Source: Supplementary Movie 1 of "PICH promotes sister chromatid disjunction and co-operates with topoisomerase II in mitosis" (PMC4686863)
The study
The authors delete the PICH gene in chicken DT40 cells (a B cell lymphoma line that grows in suspension) and test how the cells divide, with and without ICRF-193, a catalytic inhibitor of topoisomerase II, the enzyme that separates intertwined DNA molecules.

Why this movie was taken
To follow living PICH-/- cells through the rest of mitosis under mild topoisomerase II inhibition. Cells were held in prometaphase with nocodazole (about 5 h for live imaging), then released into medium with 0.1 µM ICRF-193. Green is H2B-GFP, a histone that marks chromatin. The grey cell outlines appear to be a transmitted-light image; the caption does not say so. Single panel with several cells, 25 frames, DeltaVision microscope, 100x objective, 37 °C. Frame interval and time since release are not given; no clock or scale bar is seen in the frames checked. No untreated or PICH-expressing control is in this file.

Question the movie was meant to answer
How do the chromatin and the cells behave after release from the arrest, and what do the cells look like by the end?

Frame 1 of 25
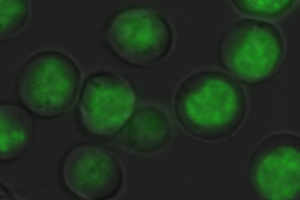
These are DT40 B-lymphoma cells, round because they grow in suspension, with H2B-GFP marking the chromatin that each must split equally between two daughters. Replication leaves sister DNAs intertwined. Topoisomerase II unlinks them by passing one duplex through another, and the spindle can then pull the sisters apart once cohesin is cut at anaphase. Threads that persist become ultrafine bridges, which other work shows are coated by PICH, a translocase thought to help resolve them. Here PICH is absent and ICRF-193 partly blocks topoisomerase II, so the test is whether the cells can still separate their chromatin and complete cytokinesis. Bare ultrafine DNA lacks histones, so H2B-GFP would reveal only chromatin-containing bridges.

No cell in view has visibly begun segregating: there is no metaphase plate, no paired anaphase masses and no furrow. Most cells hold one broad, mottled chromatin mass filling much of the cell, notched in one central cell and set to one side in its neighbour. A cell at the left edge has brighter clumps, possibly condensed chromosomes. Nocodazole-held chromosomes without a spindle could blur into such masses, but the smooth, well-bounded ones look equally like interphase nuclei, so some cells may not have been arrested. Dimmer cells probably express less reporter or lie out of focus.

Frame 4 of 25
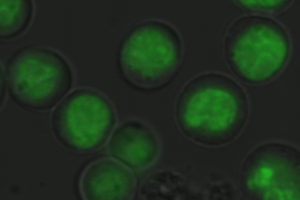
The cell in the lower right corner has probably entered mitosis. Its broad, smooth-edged H2B-GFP mass gives way to a compact, grainy band with brighter knots, then to clumps. Faint signal now spreads through the rest of the cell, as expected if nuclear envelope breakdown lets unbound H2B-GFP escape while condensin packs the chromosomes. The band could be an early metaphase plate, but the field edge cuts the cell off, so I cannot call the later clumps separated anaphase masses. A plate that rolled from face-on to edge-on is an alternative, though the new diffuse signal argues against it.

The other cells keep broad, mottled, well-bounded chromatin and show no furrow. The notched nucleus turns as its cell rolls, and the upper right cell briefly pushes out a chromatin-free lobe, unlike a rounded mitotic cell. Beside the condensed cell, these now look more like interphase nuclei than arrested chromosomes, strengthening the earlier doubt about synchrony.

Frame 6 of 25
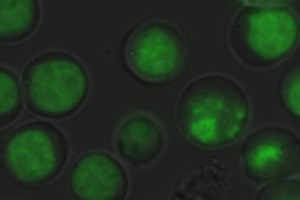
The notched central cell has probably entered mitosis. Its nucleus, still bounded but grainier one frame earlier, is replaced by one large bright clump, smaller clusters toward the cell edge and diffuse H2B-GFP between them. That fits nuclear envelope breakdown, with condensed chromosomes not yet gathered by a spindle. Fragmenting apoptotic chromatin could look similar, but the cell stays round and unblebbed. If this is entry, the cell was not held in prometaphase and is condensing with topoisomerase II already inhibited. The drug may be why its chromosomes look clumped, though focus could also blur them.

The lower right cell has probably divided. Its chromatin returned to a long, knotted band, so the earlier clumps were probably a plate seen at another angle. Now a smaller cell holds one compact bar with about half the H2B-GFP signal of the nucleus before mitosis, and a second cell presses against the side the bar runs along. These are probably sister cells in late anaphase or telophase. The partner's chromatin lies out of view, so a newly drifted-in cell cannot be excluded and a bridge cannot be judged.

The other cells keep interphase-like nuclei, several with darker areas that are probably nucleoli.

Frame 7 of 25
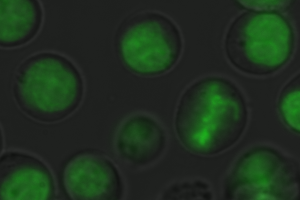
The central cell has probably built a spindle that is gathering its chromosomes toward the equator. The scattered H2B-GFP clusters have become one uneven band across most of the cell, as expected when kinetochores capture microtubules and chromosomes congress. This supports mitotic entry and weakens the apoptosis reading, since dying chromatin would not be expected to align.

Alignment looks incomplete: one end of the band holds a bright clump, and a curved strand reaches from the other end toward the cortex. The strand is probably the trailing arm of one of the chicken's long macrochromosomes, or a chromosome still congressing. Incomplete untangling by inhibited topoisomerase II could contribute, but ordinary prometaphase can look like this too. With a single band and no paired masses, the strand is not an anaphase bridge.

At the lower right, the probable daughters of the earlier division lie out of focus and overlap, so I cannot tell whether chromatin still links them or how far their nuclei have re-formed. The remaining in-focus nuclei still look like interphase.

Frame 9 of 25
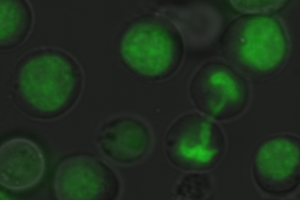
The central cell has gone through anaphase and is well into cytokinesis, but its sister chromatin is still connected. It first completed a broad, ragged metaphase plate with arms projecting from it. Two H2B-GFP masses now lie in two rounded daughters, joined by a thick strand that fades where it passes through the narrow neck. Cohesin was presumably cleaved, letting the spindle carry the centromeres poleward, while the actomyosin ring constricted around the unresolved arms.

Because the strand carries H2B-GFP, it is a chromatin bridge rather than bare ultrafine DNA. Sister arms left intertwined by inhibited topoisomerase II would explain it, and without PICH the cell may resolve them less well, but this movie cannot separate the two causes. The dim stretch at the neck may be thinned chromatin or slightly out of focus. Two long trailing arms meeting there remain possible, though the nearly continuous signal favours a bridge. Abscission cannot be judged yet.

At the lower right, a daughter-sized cell has a small, rounded nucleus with roughly the H2B-GFP signal of the earlier compact bar. It is probably one product of that division back in interphase; its sister is not identifiable. The other in-focus nuclei remain interphase-like.

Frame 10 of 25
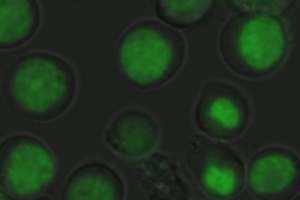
The two daughters are leaving mitosis and probably rebuilding nuclei. Their H2B-GFP has drawn in from ragged, arm-bearing masses to compact, smoother-edged, lobed bodies, as expected in telophase when chromosomes cluster and a nuclear envelope forms around them. Both cells have also lost their round shape, the lower one stretching into a broad chromatin-free lobe, which fits cortical tension relaxing at mitotic exit.

The thick chromatin bridge is no longer visible as a strand. A faint haze still runs from the lower daughter's chromatin toward the contact, with a weaker one in its sister. The link may have been resolved by residual topoisomerase II, broken, or retracted as trailing arms into the nuclei. It could equally persist out of focus, since the pair has shifted and probably tilted. The daughters still touch, so abscission is unproven, and a histone-free thread would be invisible here.

The other nuclei remain interphase-like.

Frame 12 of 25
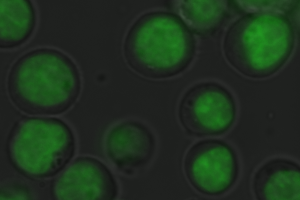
The two daughters are rebuilding interphase nuclei. The compact, lobed H2B-GFP bodies have swollen steadily into broad, better-bounded nuclei of similar size, and their signal has become dimmer per area as the same histones spread through a larger volume. Nuclear import through the new envelope and loss of condensin-driven compaction would explain this. The brighter patches inside are probably chromatin that is still compact.

The haze that ran toward the contact has faded, and no H2B-GFP strand or separate micronucleus is visible in this plane. The earlier link was therefore probably resolved, broken or drawn into the nuclei. The lower nucleus tapers to a blunt corner, which could mark a former tether, though notches come and go in undivided cells too. Both daughters are round again, so the earlier stretching was transient. They still touch, leaving abscission and any histone-free thread undecided.

The other in-focus cells stay interphase-like, their nuclei changing outline mainly as they roll.

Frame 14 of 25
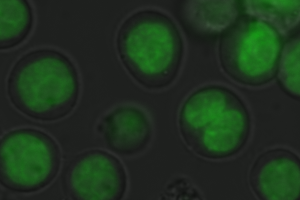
Cytokinesis has most likely failed: the two daughters appear to have merged back into one binucleate cell. They were still two rounded cells in contact one frame earlier. Now a single smooth outline encloses two nuclei pressed together, with no furrow between them. The new cell has about 1.25 times a daughter's diameter, or twice its volume, and about the H2B-GFP of both daughters together. That supports furrow regression over a newly drifted-in binucleate cell, though a swap between frames cannot be excluded.

The daughters therefore probably never completed abscission and still shared cytoplasm through a narrow bridge, which widened once the actomyosin ring no longer held it. DNA trapped there could have blocked abscission, so the earlier chromatin link may have persisted as a thin or histone-free thread. The brighter junction between the nuclei could be surviving chromatin or simply overlap. Without controls, PICH loss and ICRF-193 cannot be separated.

The probable daughter at the lower right, if it is the same cell throughout, still shows one round, daughter-sized nucleus, so failure may not be universal. Other in-focus cells remain interphase-like.

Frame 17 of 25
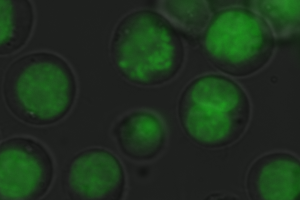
Another cell, the upper central one, has entered mitosis. Its bounded nucleus first turned granular, and one frame later distinct H2B-GFP rods and clumps lay scattered in diffuse signal, as expected when condensin compacts chromosomes and the envelope breaks down. The chromosomes now form an irregular arc along one side, leaving a hazy region with few chromosomes. They may be gathering around a forming spindle in prometaphase, though a tilted cell could look similar. No plate or separation is visible. This cell also looked interphase-like until now, so it was not held in prometaphase and is condensing with topoisomerase II already inhibited.

The binucleate cell keeps one smooth outline with no furrow as it turns, which strengthens the case for failed cytokinesis. Its nuclei stay pressed together, and the junction stays bright from several angles. A chromatin link could explain that, but overlapping nuclei would too.

The other in-focus cells remain interphase-like.

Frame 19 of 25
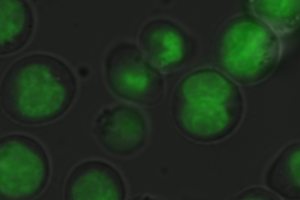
The upper central cell has segregated its chromatin and cleaved. Its chromosomes first formed a ring around a nearly chromosome-free centre, as in prometaphase when a growing spindle holds them around its equator, which supports the earlier prometaphase reading. One frame later, two smaller cells touch where it lay, each with a compact H2B-GFP mass. Metaphase alignment, anaphase and most furrowing therefore fell between frames, so residual topoisomerase II activity probably sufficed to separate most sister DNA.

Unlike the central cell's division, no continuous chromatin strand crosses this contact. The upper daughter's curved mass sends a short extension toward it, perhaps a trailing arm or part of a bridge. The lower daughter is blurred, so a bridge out of plane, or a histone-free thread, remains possible. Abscission is unproven, and the central pair also looked separate before merging.

The binucleate cell still has one outline and no furrow; the other in-focus nuclei remain interphase-like.

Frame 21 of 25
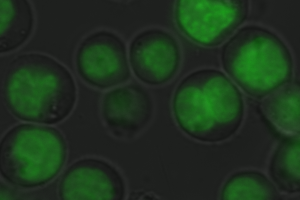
The upper central pair has left mitosis and rebuilt two interphase-like nuclei. Within one frame their compact, curved H2B-GFP masses became rounded, smooth-edged and dimmer, as expected when the nuclear envelope closes, import swells the nucleus and condensin-packed chromatin loosens. The nuclei are similar in size, with no strand between them and no micronucleus in this plane. The earlier short extension was therefore probably a trailing arm drawn into the nucleus, although a histone-free thread would be missed. Both daughters are round and clearly bounded where they touch, but the central pair looked like this before merging, so completed abscission is still unproven.

The binucleate cell keeps a single outline with no furrow, consistent with lasting cytokinesis failure. As it turns, deep notches separate its two nuclei, and the bright junction now resembles a broad zone where they overlap. That weakens the chromatin-link reading without excluding it.

The other in-focus nuclei remain interphase-like.

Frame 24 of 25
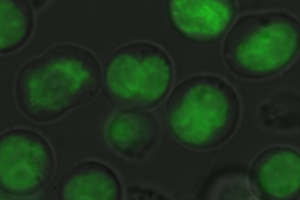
The upper central division has failed at the same step as the central one: its two daughters have merged into one binucleate cell. They still had a clear boundary one frame after rebuilding nuclei, then a single smooth outline enclosed both, and the nuclei have since pressed together. Both pairs merged about four to five frames after cleavage, which points to furrow regression rather than chance contact. Here no H2B-GFP strand was visible beforehand, so a histone-free or out-of-plane DNA link may have blocked abscission, although a defect in abscission itself is possible.

Another cell, at the left, has meanwhile entered mitosis. Its notched nucleus broke into condensed clumps, which became a ragged, branched mass. The cell is now elongating with shallow indentations on opposite sides, probably anaphase with early furrowing. Blurred chromatin still spans its middle between a brighter and a dimmer end, so sisters may be separating poorly, though tilt could cause this.

The first binucleate cell remains undivided.

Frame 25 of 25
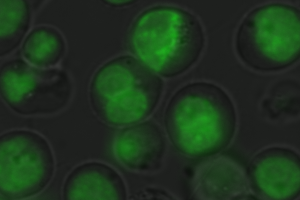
The left mitotic cell has separated its chromatin and cleaved, so mild topoisomerase II inhibition without PICH again did not stop bulk segregation. Two touching daughters hold compact H2B-GFP masses of roughly similar size. No defined strand joins them, but a faint haze tapers from the upper mass across the contact. The chromatin spanning the previous frame was therefore probably an unfinished separation or a tilted view, although the haze could be a thin or out-of-focus bridge. The lower daughter has a broad chromatin-free lobe, as one did in the central division, which fits cortical relaxation at mitotic exit, while its sister is round and looks smaller in this plane.

The central and upper central divisions remain binucleate, each inside one outline. In the newer one, the nuclei overlap along a sharp junction, so they have not fused. Both divisions followed to a clear outcome thus failed after furrowing, probably before abscission; the left one is too recent to judge, and the lower right one left the view too early to be certain. Persistent DNA links are plausible, but histone-free threads are invisible here, and without controls neither PICH loss nor ICRF-193 can be assigned the blame.

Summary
H2B-GFP shows PICH-/- DT40 cells condensing, aligning and separating chromatin while topoisomerase II is partly inhibited. Only frame numbers give the timing. In frame 1 most cells looked interphase-like, not arrested in prometaphase. A lower right cell condensed by frame 3 and probably divided between frames 5 and 6, partly out of view. The central cell probably entered mitosis at frame 6 and by frame 9 had cleaved with a thick chromatin bridge between its daughters. The bridge was no longer visible as a strand at frame 10, and two nuclei had re-formed by frame 12. At frame 14 one outline of about twice a daughter's volume enclosed both. The upper central cell condensed by frame 16, had cleaved by frame 19 without a visible strand, rebuilt nuclei by frame 21, and had merged by frame 23. A left cell had cleaved by frame 25. Bulk segregation and furrowing therefore worked, but the daughters probably stayed joined until their furrows regressed. In other systems unresolved DNA in the division plane can end in furrow regression and binucleate cells [PMC12217976]; here that cause is inferred.

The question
The movie answers this partly. Chromatin separates in bulk, once with a visible bridge (frame 9), and cells furrow, yet both divisions followed to a clear outcome ended as one binucleate cell (from frames 14 and 23, both present at 25). The left division is too recent to judge. At the lower right, one probable daughter still showed a single daughter-sized nucleus at frame 14, so failure may not be universal, though its identity is uncertain. Frames 12 and 21 show that rounded, apparently separate daughters do not prove abscission. Behaviour after release is less clear, because the cells seen dividing looked interphase-like beforehand. The sample is small, intervals are unknown, and cells roll or drift. Histone-free threads are invisible, and without controls neither PICH loss nor ICRF-193 can be assigned the cause. In HeLa cells depleting PICH alone had limited effect on binucleation [PMC10497417].

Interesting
1. Merging came late: both pairs fused about four to five frames after cleavage, once nuclei had re-formed. In another movie of the study, of PICH-/- cells expressing ATPase-dead PICH in the same drug, a PICH-marked thread with little H2B-GFP links the separating sisters, and that pair also merges after its nuclei re-form. A similar hidden thread could act here. HeLa cells with impaired catenane resolution likewise stay joined by a bridge before coalescing [PMC10497417]. Confidence is moderate, from two pairs. Labelling the midbody, the ring and RPA- or BLM-coated threads, with timed imaging and controls, would test this.

2. Cells entered mitosis asynchronously, although the protocol describes a prometaphase arrest. They may have escaped arrest, or slipped out of it into interphase before the movie began. ICRF-193 itself can also delay entry from G2 [PMC10497417]. The asynchrony is fairly certain, its cause is not. Imaging from nocodazole addition with a cell-cycle reporter and measuring DNA content would distinguish these.

3. One daughter extended a broad chromatin-free lobe in the central division (frame 10) and another in the left one (frame 25). Uneven cortical relaxation, or pressure equalising through a shared cytoplasmic bridge, could explain this. In the ATPase-dead movie, cytoplasm also bulges beside the neck before the pair merges, which fits a shared bridge. Confidence is low, since normal mitotic exit may do the same. Myosin and membrane reporters, photobleaching of a cytoplasmic marker in one daughter, and untreated wild-type cells would help.

